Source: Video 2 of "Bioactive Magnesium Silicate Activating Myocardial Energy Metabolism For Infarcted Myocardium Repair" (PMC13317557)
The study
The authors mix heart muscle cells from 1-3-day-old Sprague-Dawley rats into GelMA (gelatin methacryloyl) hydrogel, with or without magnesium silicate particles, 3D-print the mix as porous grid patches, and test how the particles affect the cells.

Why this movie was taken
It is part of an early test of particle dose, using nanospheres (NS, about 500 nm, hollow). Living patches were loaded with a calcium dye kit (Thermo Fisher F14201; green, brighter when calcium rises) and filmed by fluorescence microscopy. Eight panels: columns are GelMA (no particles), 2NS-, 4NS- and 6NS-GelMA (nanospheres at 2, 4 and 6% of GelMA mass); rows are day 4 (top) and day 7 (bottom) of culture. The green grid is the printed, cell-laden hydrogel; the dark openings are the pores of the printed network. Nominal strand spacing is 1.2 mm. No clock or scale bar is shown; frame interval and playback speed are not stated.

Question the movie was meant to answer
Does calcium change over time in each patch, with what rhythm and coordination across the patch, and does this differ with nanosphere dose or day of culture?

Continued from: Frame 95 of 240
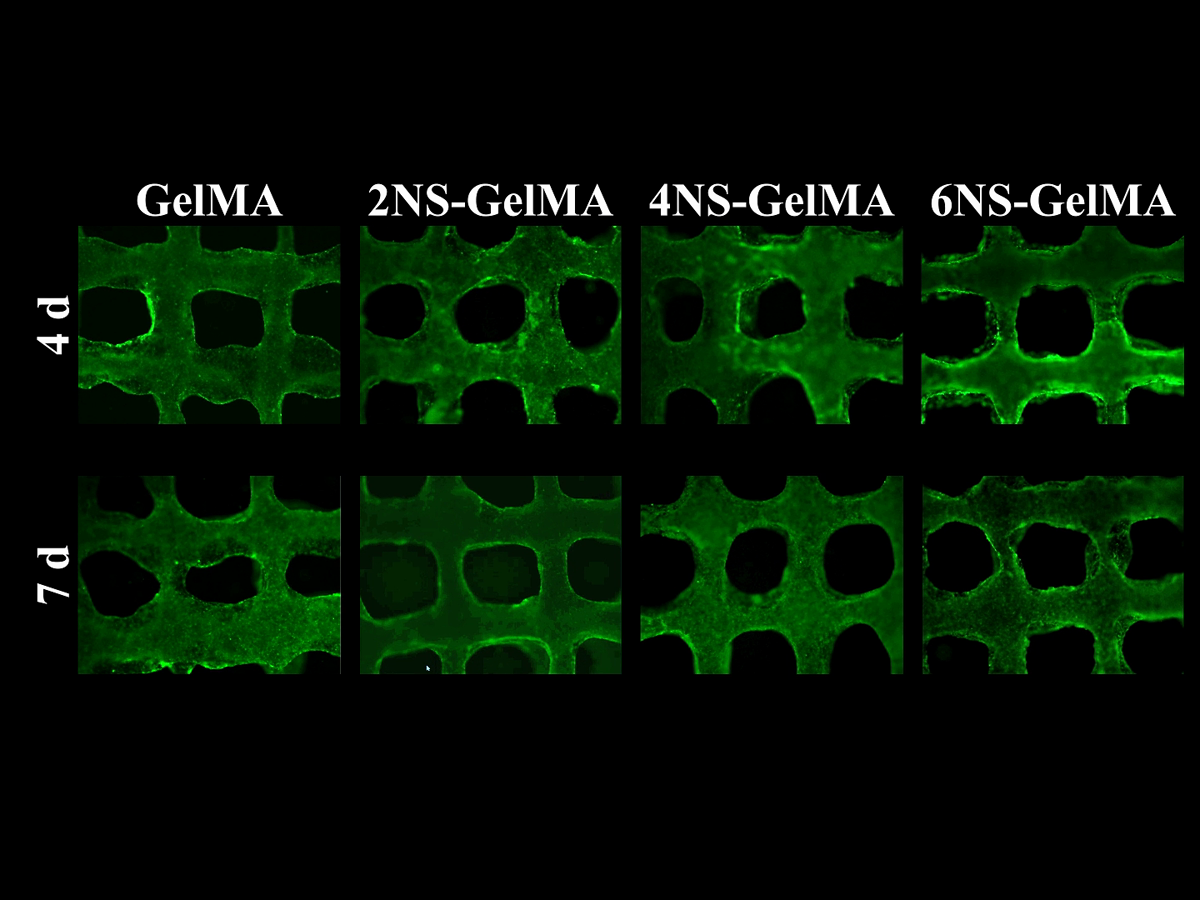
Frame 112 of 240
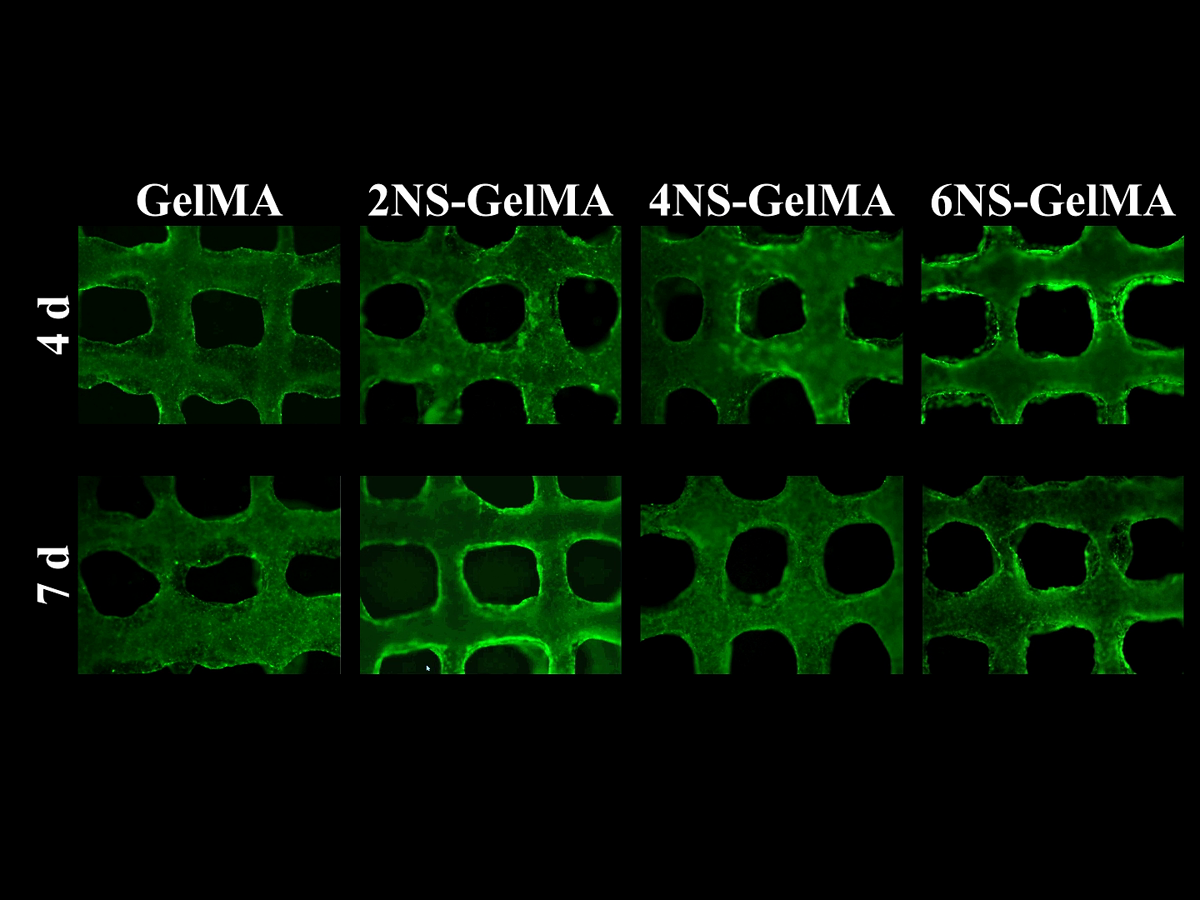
Day-4 6NS cells reveal two regions firing out of step. The lower strand is bright, then drains, while the upper strand stays near rest; only about ten frames after the lower strand fired do cells along the upper strand and the adjoining side-pore margin fire. The rise then moves down the connecting strand and along the central pore's rim over the next six frames, yet the lower strand keeps draining. The upper strand had led the first wave of the movie, so either region can go first. They may hold two pacemaker-like groups or be joined by a very slow link, and the front probably stalls at a weak junction or meets refractory cells.

Day-7 4NS cells keep their usual order, only compressed: lower pore margins light first, the strand beside the central pore flares two frames later, the upper corner last, and calcium clears within about five frames. Day-7 2NS cells peak broadly, drain and peak again 13 frames later, in keeping with their rhythm.

Day-4 GelMA's side-pore group returns to rest. Day-7 6NS cells send a wave from a side-pore margin through the lower strand toward the far connecting strand. Day-4 2NS cells cycle faintly in separate corners of the lower strand, and day-4 4NS cells at margins.

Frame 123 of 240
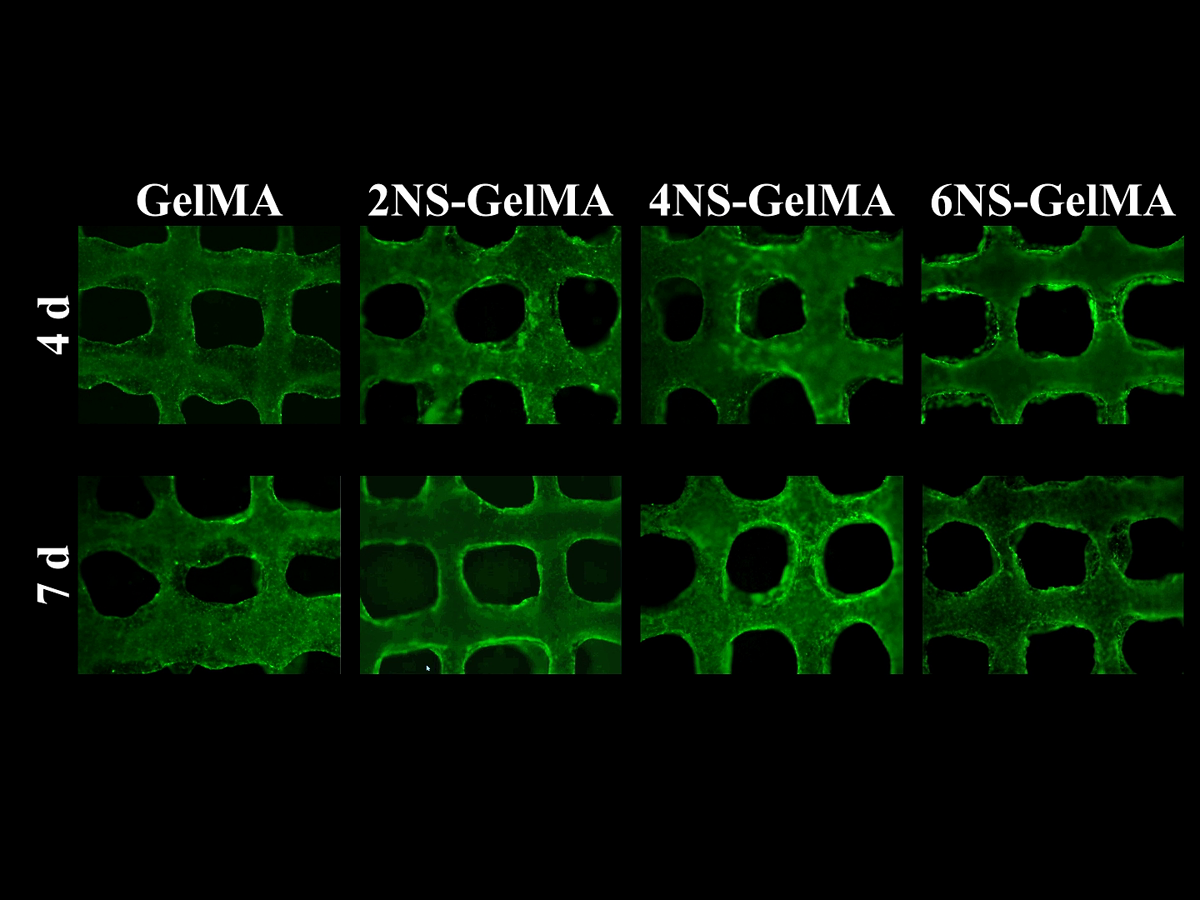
Day-7 4NS cells start another transient from below, after resting for most of the interval. Calcium rises first along lower pore margins, and within about three frames the strand between the central pore and its neighbour flares, along with both facing rims and the upper junction. The recurring order supports a preferred entry point below. The exact delay spans only an image or two, so small differences between beats should not be read as changes in conduction speed.

Day-7 2NS cells peak, clear within about six frames, rest, and now begin a modest rise that is most advanced in an upper strand, in keeping with their short cycle. In day-4 6NS, calcium peaks in the connecting strand and then drains slowly without re-exciting the lower strand, so that front evidently stopped.

Day-7 GelMA cells brighten at an upper pore margin while the central rim is still at rest, as at the start of an earlier round. Day-7 6NS cells complete their wave in the far connecting strand and drain. Day-4 2NS cells pass a faint rise from one lower corner along the lower strand, while an upper corner fires too; day-4 4NS cells flare at several separate pore margins. Day-4 GelMA only drains along its upper strand.

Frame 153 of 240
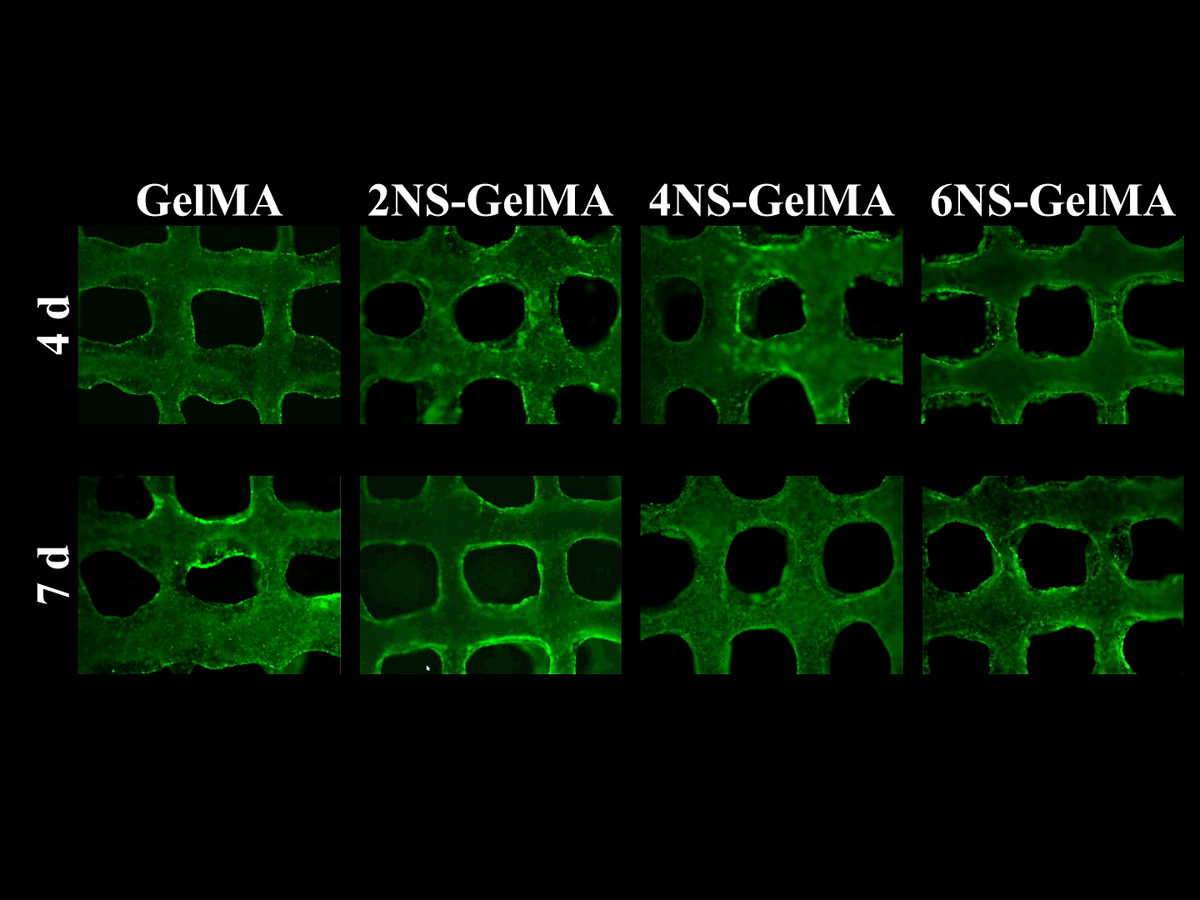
Day-7 4NS cells again fire in sequence: after draining and resting for about ten frames, a lower pore margin brightens alone, its neighbour follows, then the shared strand and the central pore's facing rim fire about four frames after the first margin, and the far rim and upper corner some three frames later. Everything is near rest about seven frames on. This supports a preferred entry point below.

Day-7 2NS cells keep their rhythm, peaking every 12-14 frames; the lower strands clear last.

In day-7 GelMA, an upper pore margin brightens three to five frames before the central rim in two rounds some 27 frames apart, with one extra central firing soon after the first. These regions may therefore be slowly linked rather than independent.

Day-4 GelMA's central group fires along its lower rim with the lower pore margin; about six frames later, as those clear, the upper rim fires together with a side-pore margin across the adjoining strand, as if the wave had crept around the pore. Day-4 6NS only drains. Day-7 6NS cells fire in the lower strand first and then in the far connecting strand. Day-4 2NS cells fire faintly several times, once through both upper and lower strands, and day-4 4NS cells cycle at separate margins.

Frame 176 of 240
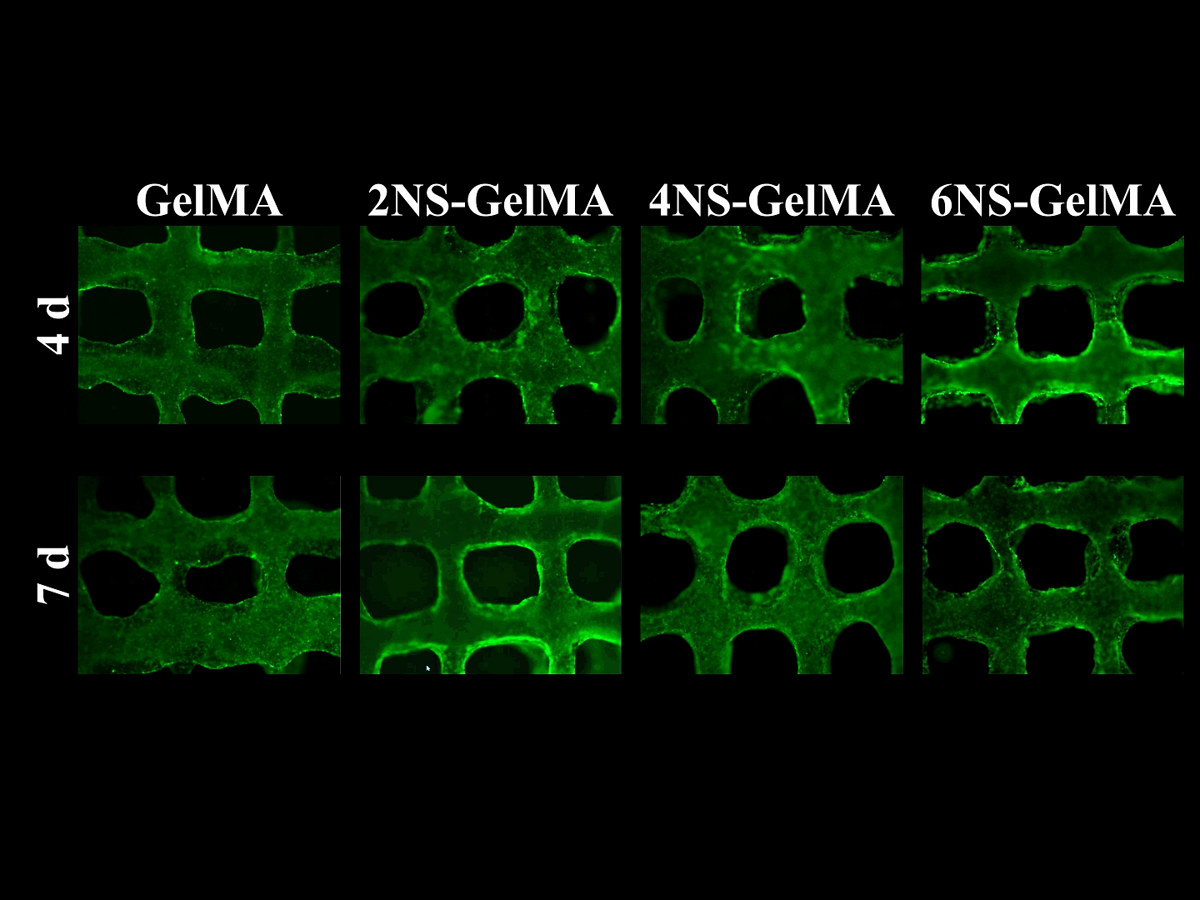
Day-4 6NS cells fire again in the lower strand after at least 20 frames near rest: calcium jumps along its length within four frames while most of the upper strand stays low. This strand has now fired prominently several times, and the upper region took its own turn in between. The two probably hold separate pacemaker-like groups joined by a weak link, though a very slow connection remains possible.

Day-7 4NS cells repeat their sequence. Lower pore margins rise first, cells around the central pore and upper strands peak about four frames later, and calcium clears within the next four to six. With just over 20 frames between transients, route and rhythm both recur.

Day-7 2NS cells peak twice 12 frames apart, nearing rest between beats, and the lower strands again clear last.

Day-4 GelMA's upper pore margin flares twice, without the central group visibly following, although the two had fired together earlier, so recruitment there is unreliable. Day-7 GelMA cells drain and start no new patch-wide round. In day-7 6NS the last wave runs the other way, ending at the side-pore margin that usually leads and then at the central pore's upper rim. Day-4 2NS cells pass a faint rise through lower and then upper strands; day-4 4NS cells flare at scattered margins.

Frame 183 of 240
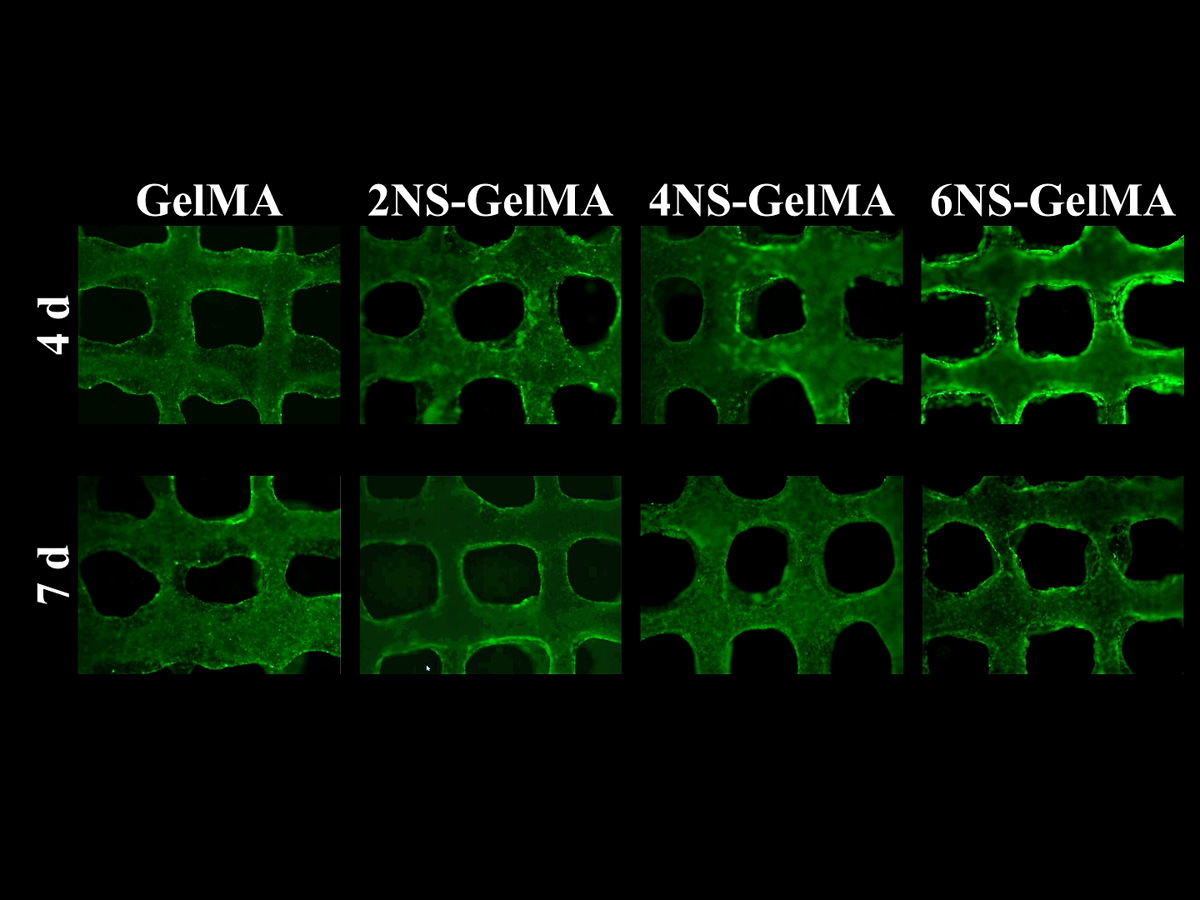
Day-4 6NS cells extend their beat into the upper region. The lower strand stays high, and about five frames after it was already bright, calcium rises strongly along the upper strand's margins. Cells in the connecting strand and facing side-pore margin then flare over the next frame or two. In the previous round the upper region also fired after the lower one, roughly ten frames behind, so lower-then-upper order has now occurred twice. The first wave of the movie, however, ran from upper to lower, and one lower beat recruited no upper response. A slow link that conducts in either direction and sometimes fails fits all four, although two loosely coupled rhythms remain possible.

Day-7 GelMA cells switch on abruptly at the upper pore margin, while the central rim is at rest. If the two are linked, the rim should follow.

Day-7 2NS cells spend the interval clearing calcium toward rest, the lower strands again last. Day-7 4NS is mostly in its pause. In day-4 GelMA the upper pore margin stays high and then, as it fades, the central pore's upper rim begins to rise. Day-4 2NS cells drain their last faint transient, and day-4 4NS cells brighten along the central pore's upper rim as a side-pore margin fades.

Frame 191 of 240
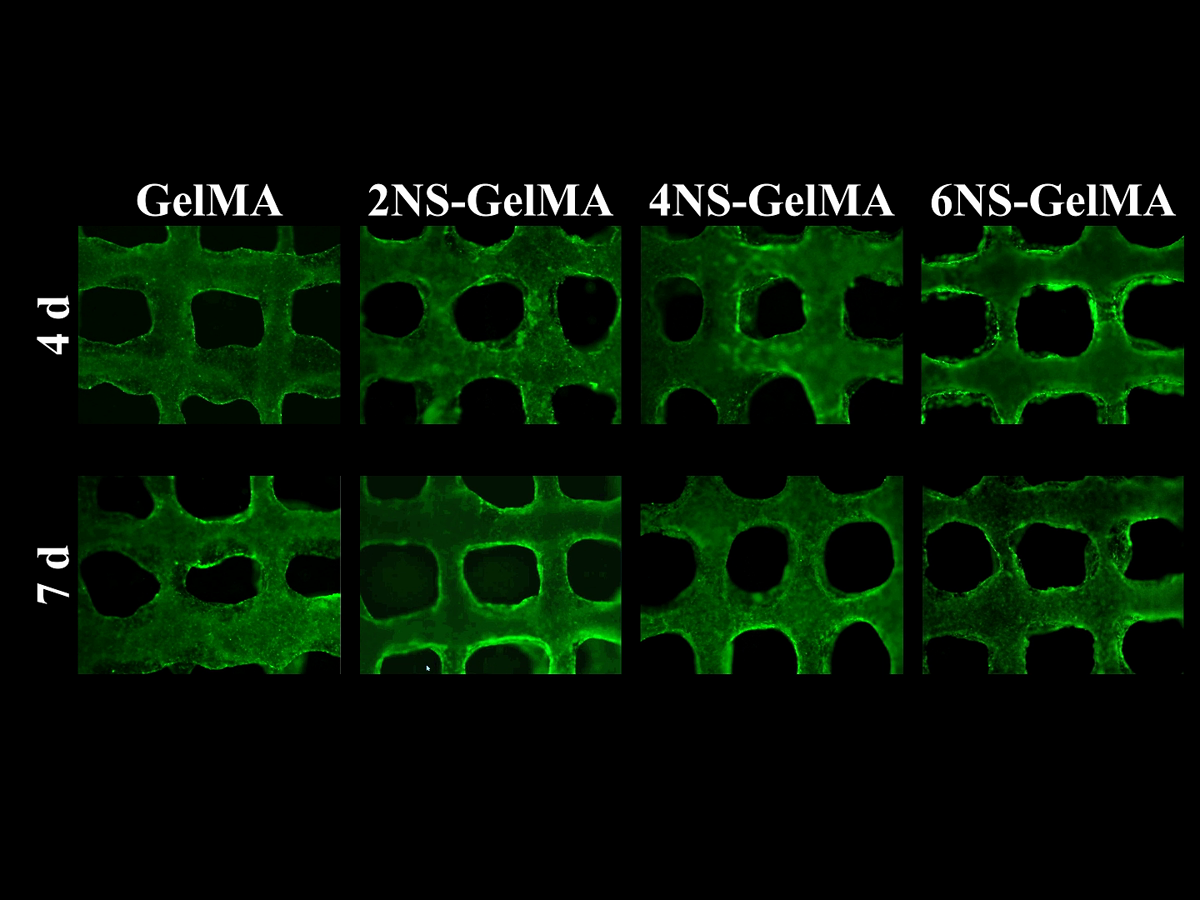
Day-7 GelMA cells did what a link between their regions would predict. After the upper pore margin fired, calcium rose abruptly along the upper rim of the central pore and a side-pore margin about four to five frames later, then began to fall. This is at least the third upper-then-central round, so slow or indirect conduction through particle-free gel now looks more likely than independent pacemakers.

In day-4 6NS, calcium reaches the central pore's upper and facing rims over the first three to four frames, while the lower strand and the side-pore margin that flared earlier drain. Cells on the two sides of one connecting strand therefore peak at different times, suggesting that conduction follows cell-rich margins more readily than it crosses the gel.

Day-7 2NS cells rest, then fire across most strands, an upper strand slightly ahead and the lower strands and central rim strongest. Day-7 4NS cells have begun their next beat, with two lower pore margins already bright. In day-4 GelMA the central pore's upper rim fires briefly, some eight frames after the upper pore margin, while its lower rim stays quiet. Day-7 6NS cells start a new wave beside a side pore. Day-4 2NS cells fire faintly at an upper corner, and day-4 4NS cells at separate margins.

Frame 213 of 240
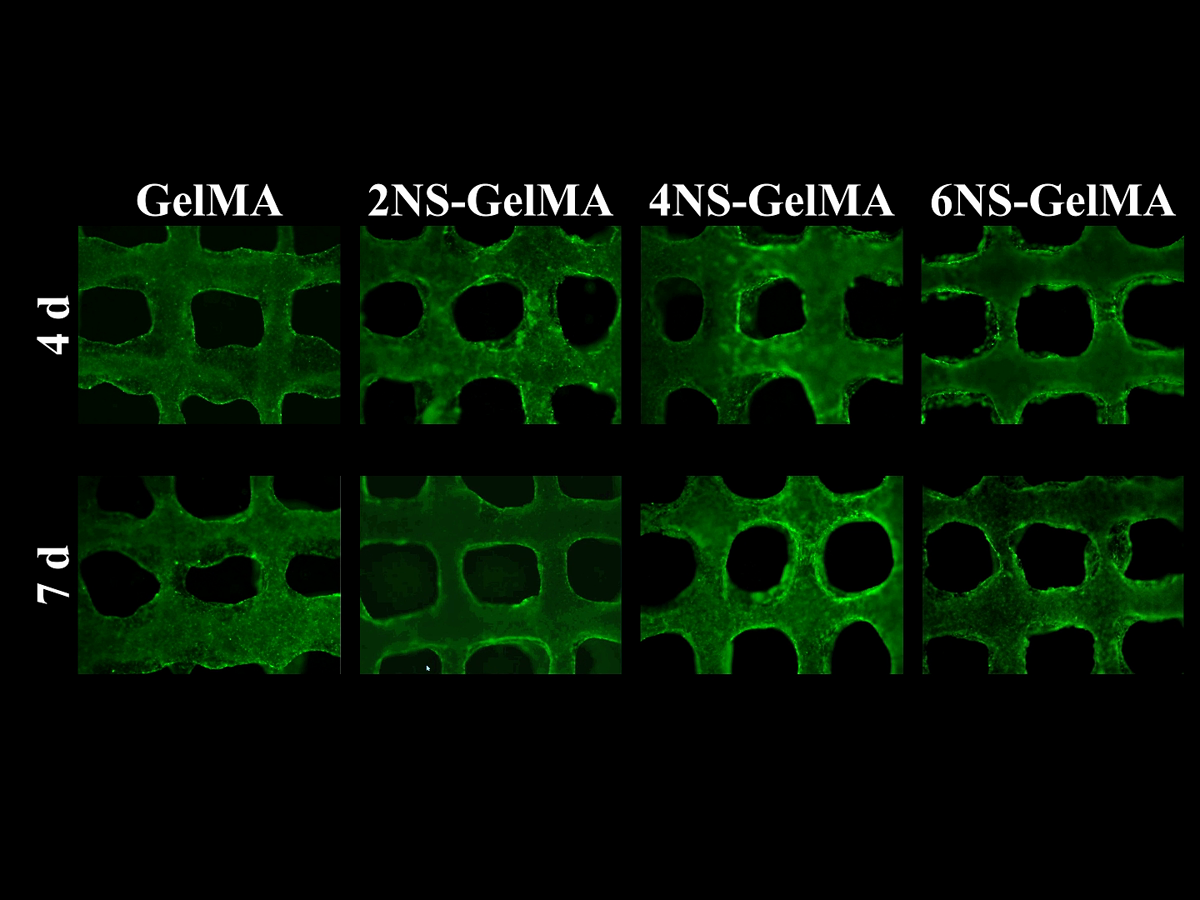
Day-7 4NS cells carry the beat that started at the lower margins into the rest of the patch. Within about three frames of that start, calcium rises around the central pore, in the shared strand and at an upper corner as the lower margin dims, and the patch nears rest about five frames later. After a pause the same lower margin fires alone, and within about five frames the shared strand and facing pore rims flare strongly. Two more beats in the same order, 21 frames apart, favour a stable entry point below.

Day-7 2NS cells clear, rest and peak once more about 15 frames after their last high. Their upper pores lead and their lower strands are strongest, then drain last.

In day-7 GelMA, a side-pore margin and the lower edge brighten as the central rim fires a second time, only seven frames after the first, then all drain; later the upper margin fires without recruiting the rim, so that link can fail. Day-7 6NS cells send one wave through the lower strand to the far connecting strand and start another at the same side pore. Day-4 6NS only drains slowly. Day-4 2NS cells fire faintly in lower and upper strands; day-4 GelMA and 4NS fire only at local margins.

